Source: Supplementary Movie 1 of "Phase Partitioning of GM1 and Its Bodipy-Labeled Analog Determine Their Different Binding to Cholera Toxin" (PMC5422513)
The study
The authors combine atomistic simulations with binding experiments to ask how the membrane environment affects binding of the cholera toxin subunit CTxB to its glycolipid receptor GM1 and to a bodipy-labelled GM1.

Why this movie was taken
To follow toxin binding from the moment of addition. It films giant unilamellar vesicles (GUVs), synthetic membranes without cells, made of DOPC:SSM:cholesterol:GM1 (40:40:20:0.1), with coexisting liquid-ordered (Lo) and liquid-disordered (Ld) domains. Top panel, green: Alexa 488-labelled CTxB, added to 400 ng/ml. Bottom panel, red: the same field, Fast DiI, a marker of the Ld domains. Confocal images of the equatorial plane, so vesicles appear as rings; one frame every 5 s. The clock runs from 00:00 to 03:45; it is printed with "sec", but the frame count and interval fit minutes:seconds. Experiments were done at 10°C. No scale bar is seen in the supplied frames.

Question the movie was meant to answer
When and where on the vesicle membrane does CTxB signal appear after addition, and does its distribution relative to the Ld marker change over time?

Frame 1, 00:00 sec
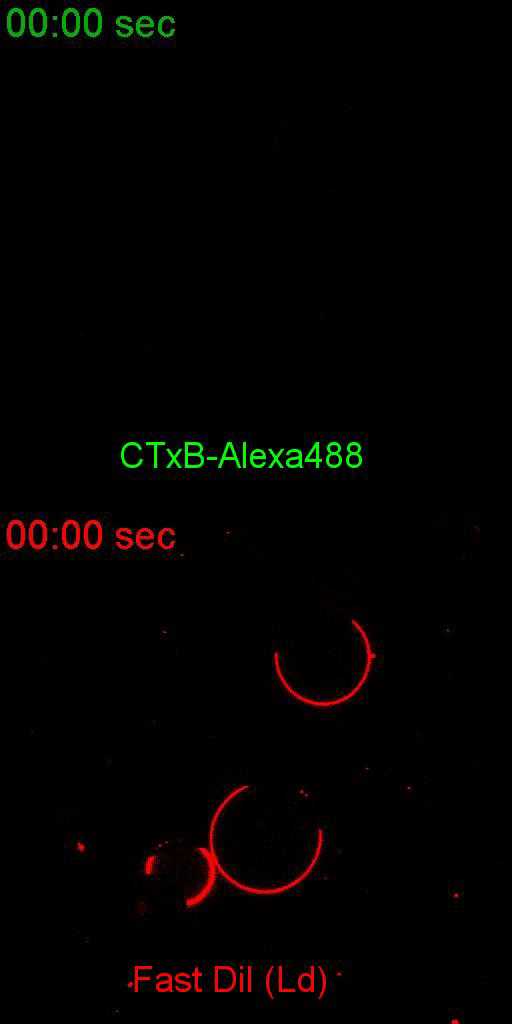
These vesicles are cell-free models of a plasma membrane whose lipids have separated into two fluid phases. Saturated sphingomyelin packs with cholesterol into tight Lo domains, while unsaturated DOPC dominates the looser Ld phase. About one lipid in a thousand is GM1, whose sugar headgroup is the toxin's receptor. CTxB is a pentamer with five GM1 sites, so a toxin that lands on one receptor can capture others diffusing nearby and hold on more tightly. In other model membranes, CTxB bound to native GM1 usually collects in Lo domains. The experiment asks where the toxin accumulates here, and whether phase affects how well GM1 is recognised.

At time zero the membranes are already phase-separated, but no bound toxin is detectable: the CTxB channel is dark along every vesicle. Fast DiI marks Ld as long continuous arcs on two large vesicles, each ending abruptly at one gap. These gaps are most likely single large Lo domains that exclude the dye, as expected when small domains merge to shorten their boundary. A smaller vesicle touching the lower one has two separate Ld arcs; their greater thickness may mean stacked bilayers or an oblique section. If toxin favours Lo, its signal should fill the gaps.

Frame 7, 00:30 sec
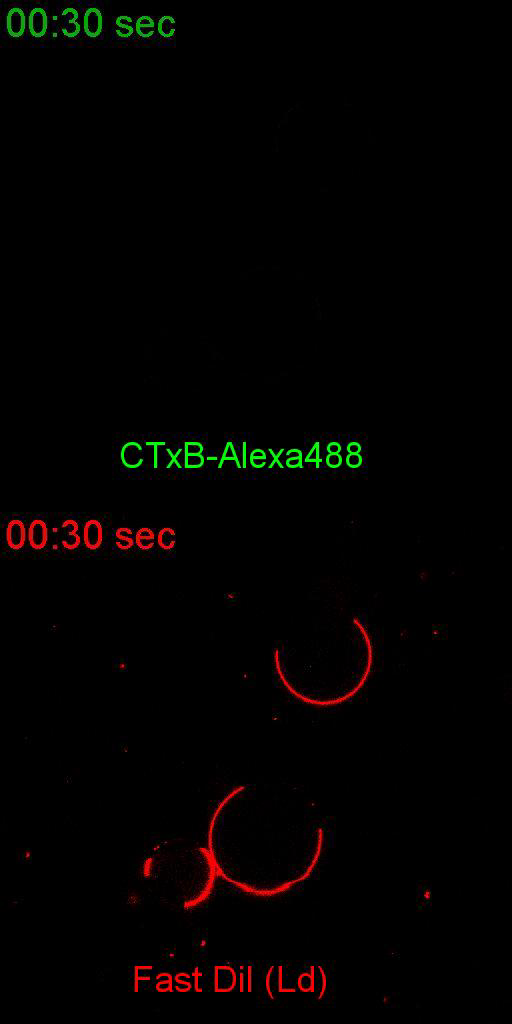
Toxin has not detectably reached the membranes. The CTxB channel stays almost black, and no haze of free toxin appears in the surrounding solution. The only signal is a trace of about 1% of the display range or less, mainly along the Fast DiI gaps of the two large vesicles. A weaker form of it was already present in the first frame. It could be background from the Lo membrane or a small amount of stray labelled toxin, and it does not by itself show that binding has begun.

The phase pattern is stable: each large Ld arc keeps its ends in nearly the same place. Tiny Fast DiI spots within the lower vesicle's gap change between frames and are probably small Ld islands drifting through the optical plane.

Between 25 and 30 s, the lower vesicle's smooth Ld contour turns wavy and locally thicker. Ld membrane bends easily, so a drop in tension or a small vesicle docking there could explain this; with no detectable toxin at that site, binding is an unsupported cause.

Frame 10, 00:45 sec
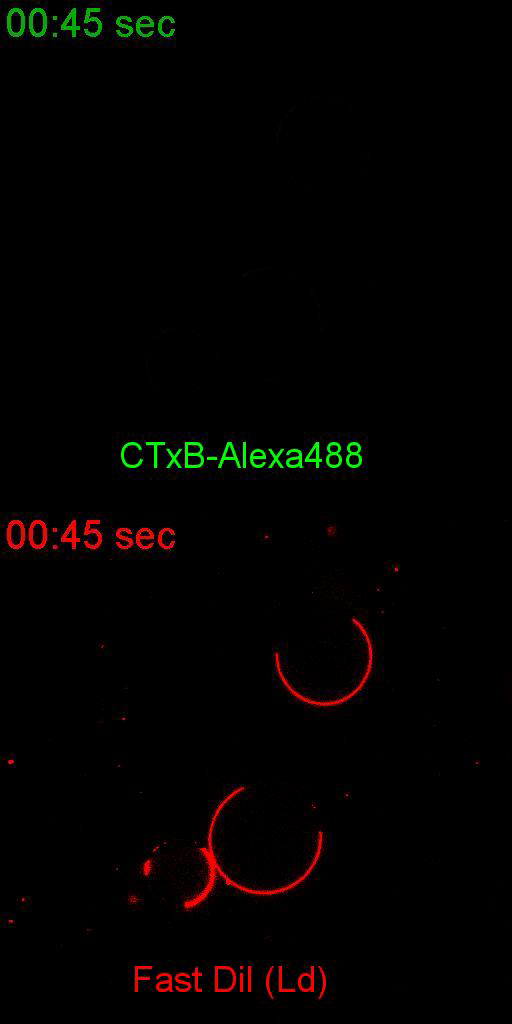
The movie's own "CTxB added" label appears at 35 s, so the earlier dark frames are probably a pre-addition baseline. Ten seconds after the label, toxin binding is still close to undetectable, and no free toxin shows in the surrounding solution, so toxin has probably not yet been carried into the imaged field. The CTxB traces along the Fast DiI gaps of both large vesicles have crept up since the first frame, with no matching rise on Ld, but they remain near 1% of the display range. Because most of this rise came before the label, it may be stray toxin or background, and it does not establish binding after addition.

The Ld arcs keep the same ends, so addition has not visibly rearranged the phases. The lower vesicle's wavy Ld contour is smooth again by 35 s, showing that the fluid membrane relaxed within one frame interval. A passing small vesicle or flow from pipetting could have bent it briefly; the quick recovery argues against lasting toxin-driven remodelling.

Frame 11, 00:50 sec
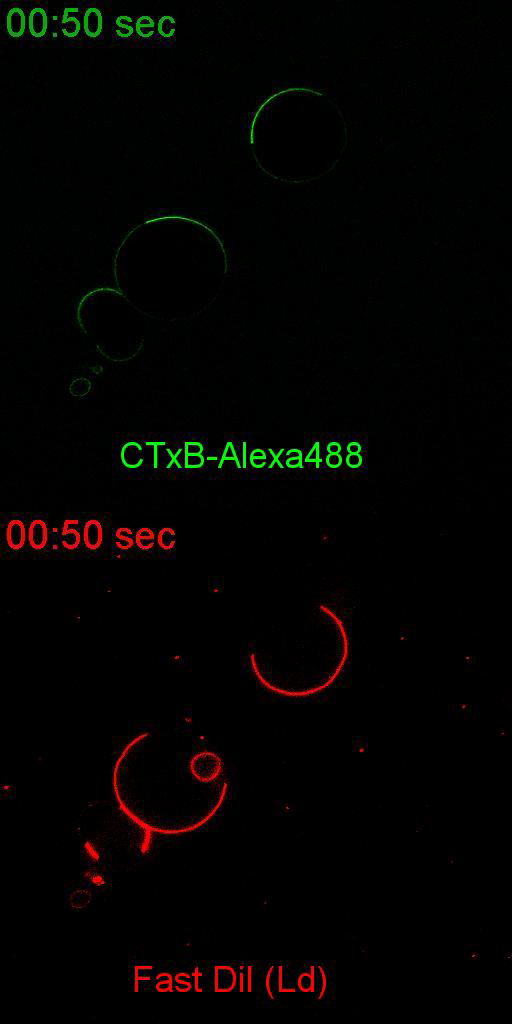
Toxin has now clearly reached the vesicles and is binding mainly in Lo. Within one 5 s interval, 15 s after the addition label, CTxB lights up along the Fast DiI gaps of both large vesicles, equally strongly on the two, and two CTxB arcs on the small vesicle lie between its Ld segments. CTxB along the large Ld arcs is roughly ninefold weaker but suggests some binding there too; dye bleed-through is less likely, since those arcs were equally bright in Fast DiI beforehand. GM1 enrichment in Lo, better receptor recognition there, or both could explain the bias.

Free toxin arrives in the same frame: a faint CTxB haze fills the solution outside the vesicles, having been absent 5 s earlier. The vesicles also shifted by different distances, so flow probably carried toxin in, and this onset reflects delivery as well as binding. The gaps persist with similar size and orientation, so toxin is marking existing domains.

The haze is missing from the interiors of both large vesicles, so their bilayers are keeping toxin out. A Fast DiI ring now visible within the lower vesicle has no detectable CTxB; it is probably an enclosed vesicle, shielded in this way.

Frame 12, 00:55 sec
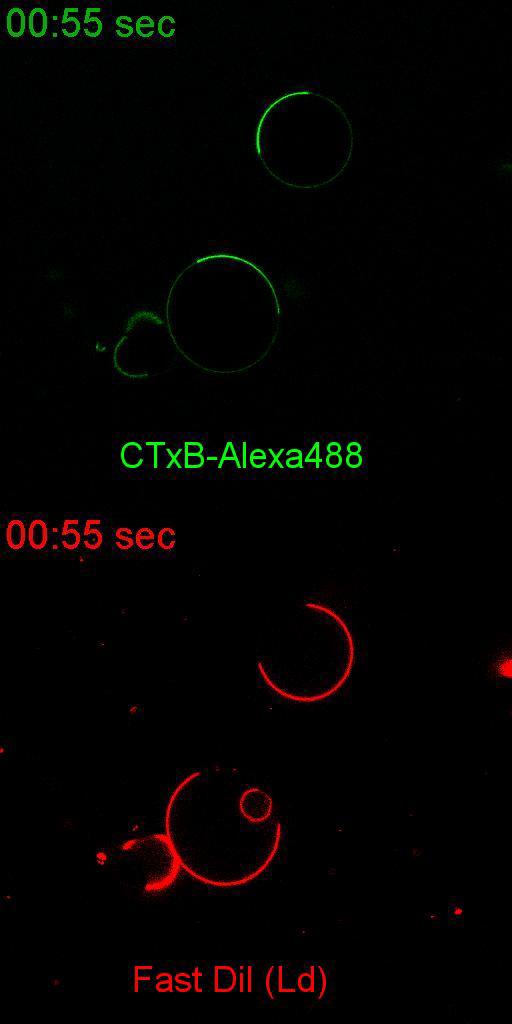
Toxin keeps accumulating on GM1, and both phases gain. Over 5 s, CTxB on Lo rises by about half on the upper vesicle and by about a third on the lower one. The much weaker Ld signal more than doubles on both. CTxB now traces the Ld arcs as a thin, nearly closed outline, supporting weaker binding in Ld rather than complete exclusion; the Lo excess narrows to five- or sixfold, although the display floor may have hidden some early Ld signal. The haze of free toxin outside the vesicles is already fading, so the concentrated front is probably mixing away or being captured.

The enclosed vesicle moves with its host and still shows no CTxB, although comparably Ld-rich outer membrane is now labelled. This strengthens the view that the intact outer bilayer keeps toxin out.

Flow probably still shifts and turns the vesicles. The small one seems to have rolled against its neighbour, carrying its alternating Lo and Ld regions around together. Its arcs are now broader and blurred in both channels, favouring an oblique section over stacked bilayers. On the upper vesicle the Fast DiI gap narrows while the CTxB arc keeps its length, so a small change in how the optical plane cuts the domain is likelier than toxin-driven shrinkage.

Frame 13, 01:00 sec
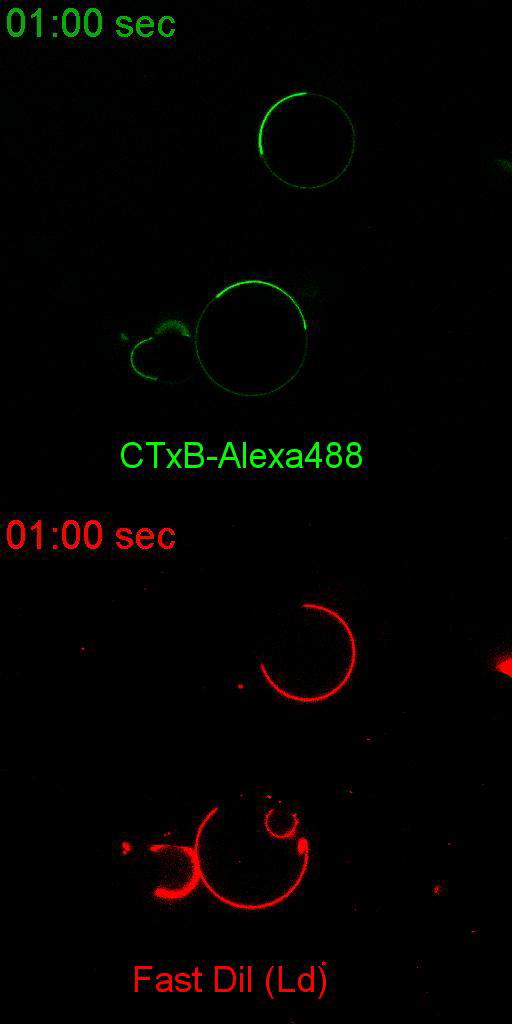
Toxin binding is slowing but has not stopped. CTxB along Ld gains about a fifth in 5 s on both large vesicles. On Lo the gain is about a tenth on the upper vesicle and small on the lower one, so the pattern stays the same: strongest across Lo, faint along Ld. The haze of free toxin has mostly gone from the solution, so a falling local supply probably contributes to the slowing. The domain ends still match between the two markers, so bound toxin has not visibly rearranged the phases.

The enclosed vesicle now shows a gap in its Fast DiI ring, probably an Lo domain turned into the optical plane. That gap carries no detectable CTxB, although Lo membrane on its host is strongly labelled. This is a stronger test of shielding than before, and it supports an outer bilayer that remains toxin-tight.

A compact Fast DiI body has appeared on the inner side of the host, at one end of its Ld arc. Without matching CTxB, it is probably a small internal Ld-rich vesicle or inward bud carried into focus. Flow still moves the lower pair, while the upper vesicle barely shifts.

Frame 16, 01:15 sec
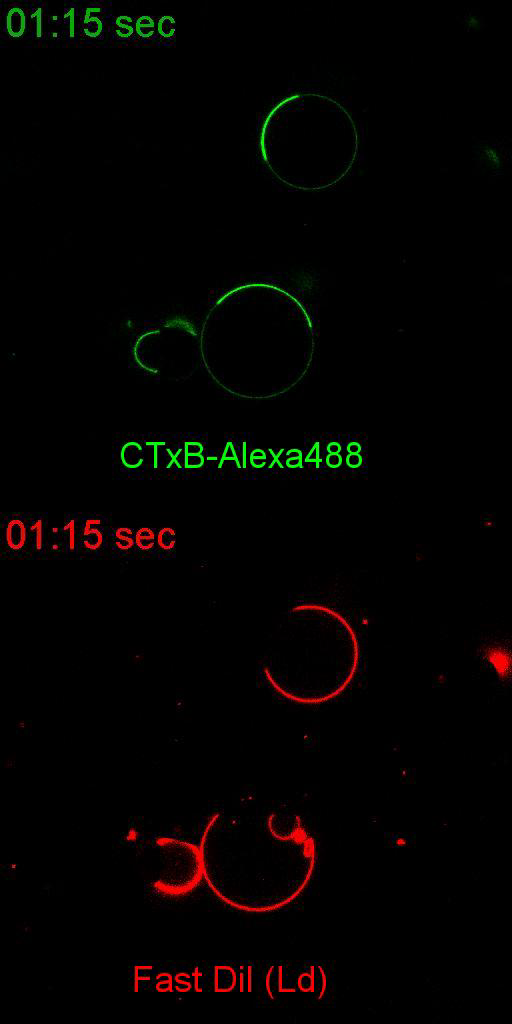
Toxin binding is levelling off. Over 15 s, CTxB on Lo gains about a tenth on the lower vesicle and nearly a fifth on the upper one, much slower than the initial rise. The faint Ld outline peaks at about 65–75 s. The haze of free toxin outside the vesicles has largely disappeared by 65–70 s, so local toxin is probably running low; filling of accessible GM1 could also slow binding. Most of the lower Lo arc is below the display limit, so saturation does not explain the slowing there. CTxB and Fast DiI still meet at the same boundaries; the upper vesicle's whole pattern turns by about 10°, as in rotation, not domain spreading.

Inside the lower vesicle, a second Fast DiI-rich body appears faintly at 65 s, brightens by 70 s and then persists between the enclosed vesicle and the body at the host wall. These are probably small internal vesicles or a membrane connection drifting into focus. Both bodies outshine the host's Ld arc in Fast DiI yet lack CTxB, so they are probably shielded from toxin, which argues against toxin-driven inward budding. The enclosed vesicle's gap also remains unlabelled.

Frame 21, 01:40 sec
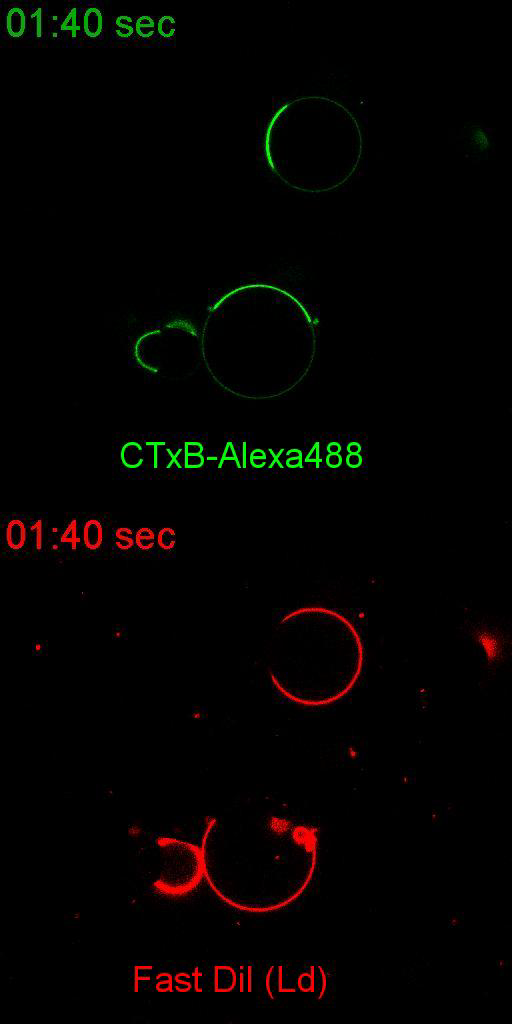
The two phases now part company: toxin holds on Lo while its faint signal on Ld begins to fall. Over 25 s, Lo CTxB is steady on the lower vesicle and rises by about a tenth on the upper one, whereas the Ld outline loses roughly 5–10% on both. Bleaching alone should dim both phases, so weaker retention in Ld is likely, though still a small effect. The CTxB and Fast DiI arcs still meet at the same boundaries. The upper vesicle keeps turning; its shorter Lo arc is better explained by a changed section than by toxin-driven shrinkage.

The new event is on the lower vesicle's phase boundary. Small bodies carrying both Fast DiI and CTxB appear on the outer side at both ends of the Lo arc from about 85–90 s and persist. They are probably docked vesicles or outward buds. Line tension favours budding at such boundaries, but toxin need not be the cause.

The second internal body now resolves as a hollow ring, so it is a small vesicle rather than just a membrane connection. The first enclosed vesicle changes from an open ring to a filled patch, probably as it drifts and is cut near its Ld cap. Neither binds detectable CTxB, whereas the outer bodies do, strengthening the case for shielding.

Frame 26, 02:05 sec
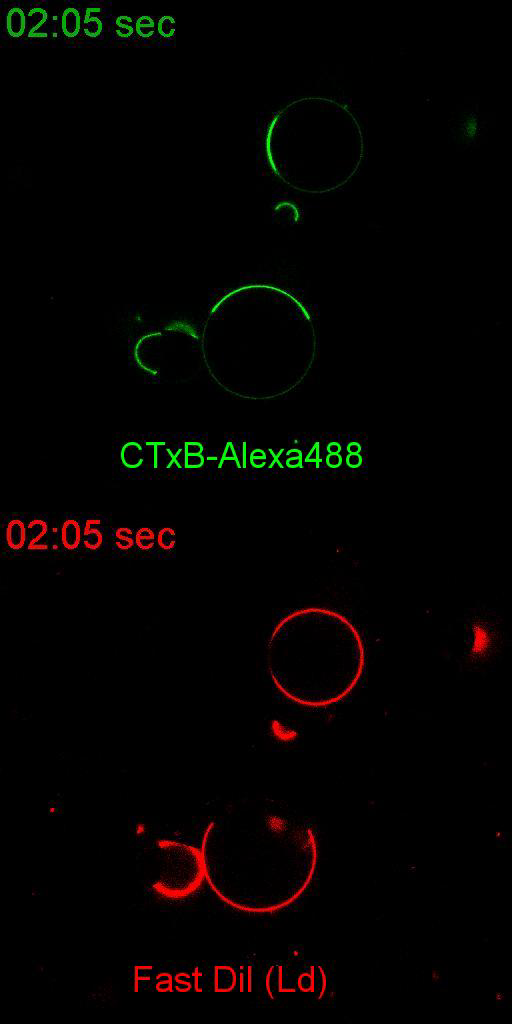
A newly arriving small vesicle independently repeats the binding pattern. Fast DiI appears faintly between the two large vesicles at 105 s and sharpens into an arc by 115 s as the vesicle drifts into the optical plane. Its opposite side already carries CTxB by 110 s, so toxin probably bound in Lo before it came into view.

On the large vesicles, Lo toxin stays near its plateau while the Ld outline loses roughly another tenth on both. Stable Fast DiI along the same arcs makes defocus an unlikely cause. The upper vesicle's Lo arc shortens further while its size holds, and the lower one's barely changes. Rotation toward the domain's edge explains this better than a general toxin effect on Lo, although slow remodelling of one domain cannot be excluded.

The outer bodies at the lower vesicle's phase boundary are gone, the CTxB-bright one by 105 s, so my suggestion of buds weakens; loosely docked vesicles are likelier. The hollow internal vesicle and its wall-side neighbour fade to haze by 115 s, probably drifting out of focus, while the host membrane stays smooth.

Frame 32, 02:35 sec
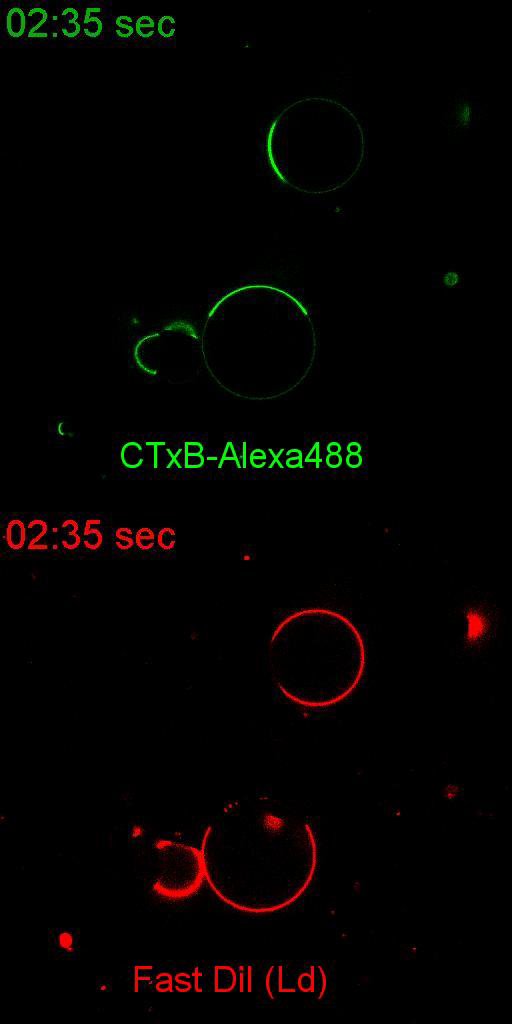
Toxin stays at its plateau on Lo, and the domains it marks remain intact, while the weak Ld signal loses about another tenth over 30 s. The upper vesicle's Lo arc, which had been shortening, lengthens modestly by 150–155 s, mainly at its lower end, while the Fast DiI gap widens with it. This reversal favours rotation through the optical plane and argues against progressive remodelling of that domain.

The small vesicle between the large ones leaves the plane by 135 s, and two others drift in. One carries a CTxB arc beside a Fast DiI-rich patch, repeating the Lo bias. The other shows a nearly closed CTxB ring at 140–145 s but only faint Fast DiI specks, so its section is probably mostly Lo with tiny Ld islands. Its later filled CTxB disc fits a cut nearer its cap.

Several Fast DiI specks line the lower vesicle's Lo arc from 145 s. They are probably small Ld islands, though docked particles are possible; similar specks before addition mean toxin need not have made them. The remaining enclosed vesicle still lacks CTxB, so shielding persists.

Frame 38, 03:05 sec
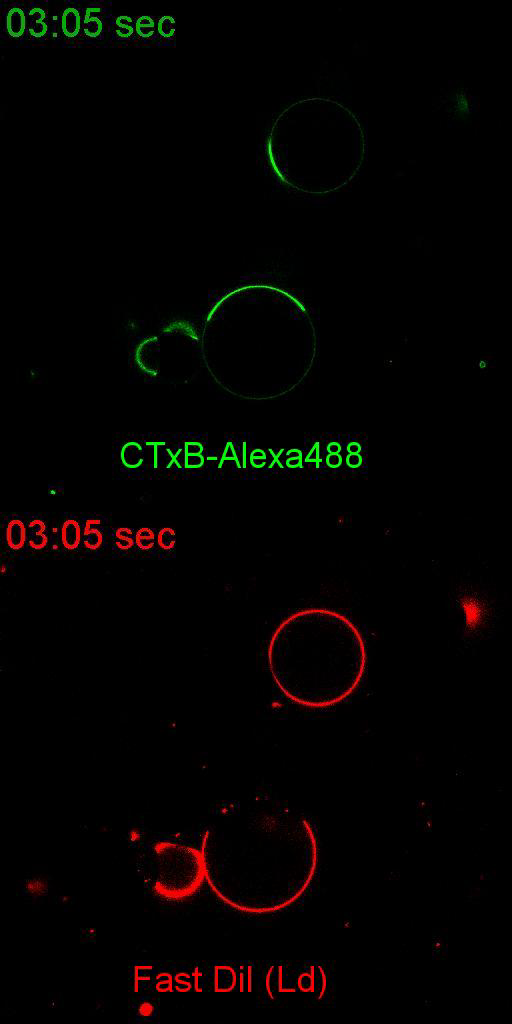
Toxin holds on the lower vesicle's Lo domain, and the main change is in how the upper vesicle's Lo domain is sampled. Its CTxB arc shortens again, from the upper end, while Fast DiI fills in the facing gap, making the Ld ring almost continuous by 180 s. The two markers now overlap instead of meeting end to end, and the arc's CTxB dims by about a tenth. Most likely the domain has rolled until its edge runs along the optical plane, so one optical section collects light from both phases. General mixing of the phases or dye entry into Lo is less likely, because the lower vesicle keeps a wide Fast DiI gap. Local remodelling of the upper domain remains possible. The faint toxin signal on Ld keeps falling on both vesicles.

The lower vesicle turns slightly as a unit: both ends of its Lo arc shift the same way in both channels, with arc length held. Fast DiI specks persist along this arc without clearly merging into the Ld phase. The enclosed vesicle fades to haze, probably drifting out of focus, still without detectable CTxB.

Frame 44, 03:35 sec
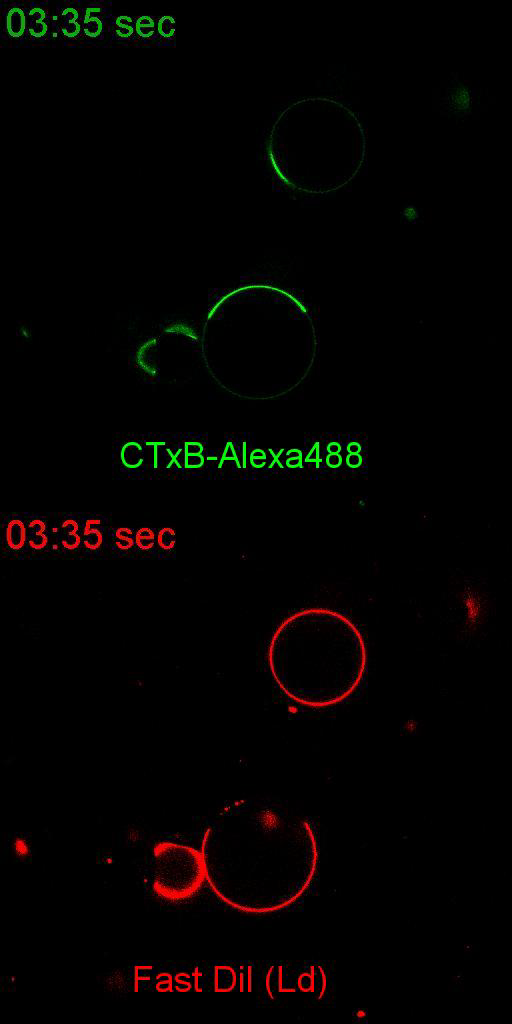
Three minutes after addition, toxin remains steady on the lower vesicle's Lo domain, with no sign that bound CTxB is spreading from Lo into Ld; its Ld signal is instead still edging down. On the lower vesicle, the CTxB arc keeps its length and still spans the Fast DiI gap. The upper vesicle's CTxB arc turns by about another 10°, its length fluctuating between roughly 45° and 60° of the outline without a clear trend, while its Ld ring stays nearly continuous. This is consistent with the domain edge still lying along the optical plane. Slow remodelling of this one domain remains possible.

Fast DiI specks along the lower Lo arc vary in number between frames and end up grouped toward one boundary. If they are Ld islands, they are probably diffusing in and out of section; none is seen merging with the large Ld phase.

A drifting vesicle brings a CTxB arc beside a compact Fast DiI body, again pairing toxin with dye-poor membrane. The enclosed vesicle's Fast DiI haze strengthens, supporting earlier defocus rather than loss, and it still lacks detectable CTxB, so shielding persists.

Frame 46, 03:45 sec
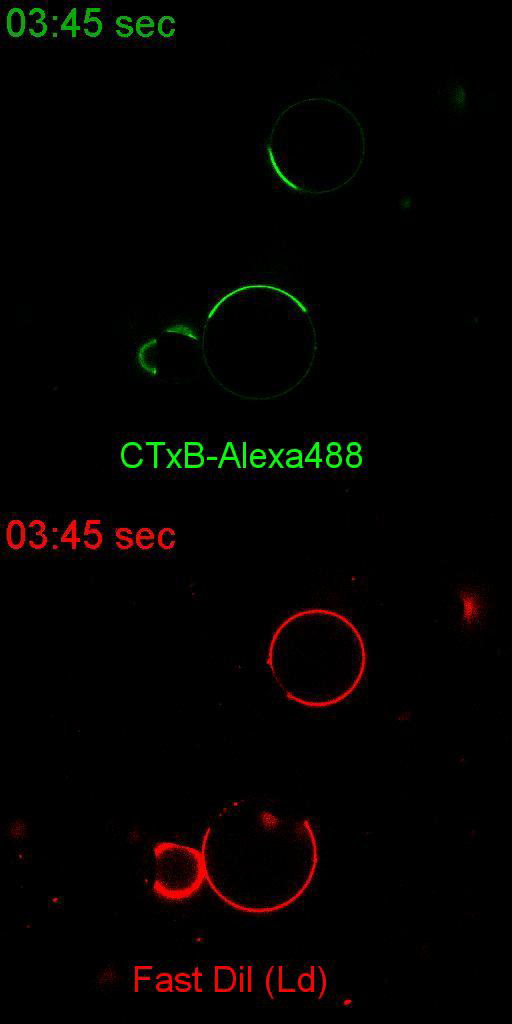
The upper vesicle's Lo domain is rolling back into the optical plane, while bound toxin stays concentrated in Lo. Its CTxB arc lengthens again, mainly at the lower end, and the facing Fast DiI line thins until a faint gap partly reopens by 225 s. This second reversal makes the slow remodelling I left open less likely and again favours a domain edge shifting through the section over phase mixing. Small Fast DiI spots at the gap's ends are probably passing or docked particles, seen too briefly to call buds.

The lower vesicle and its small neighbour hold their CTxB and Fast DiI arcs in place, and the enclosed vesicle still lacks detectable CTxB.

Overall, toxin appeared abruptly 15 s after the addition label, mostly in existing Lo domains and weakly in Ld. The balance then shifted: from its peak at about 65–75 s, the Ld signal fell by about 40% on both large vesicles while the lower vesicle's Lo signal held, so the Lo excess nearly doubled. Bleaching alone should dim both phases in proportion. Toxin may be leaving Ld or moving from Ld to Lo, but the movie cannot say which, nor separate GM1 enrichment in Lo from better receptor recognition there.

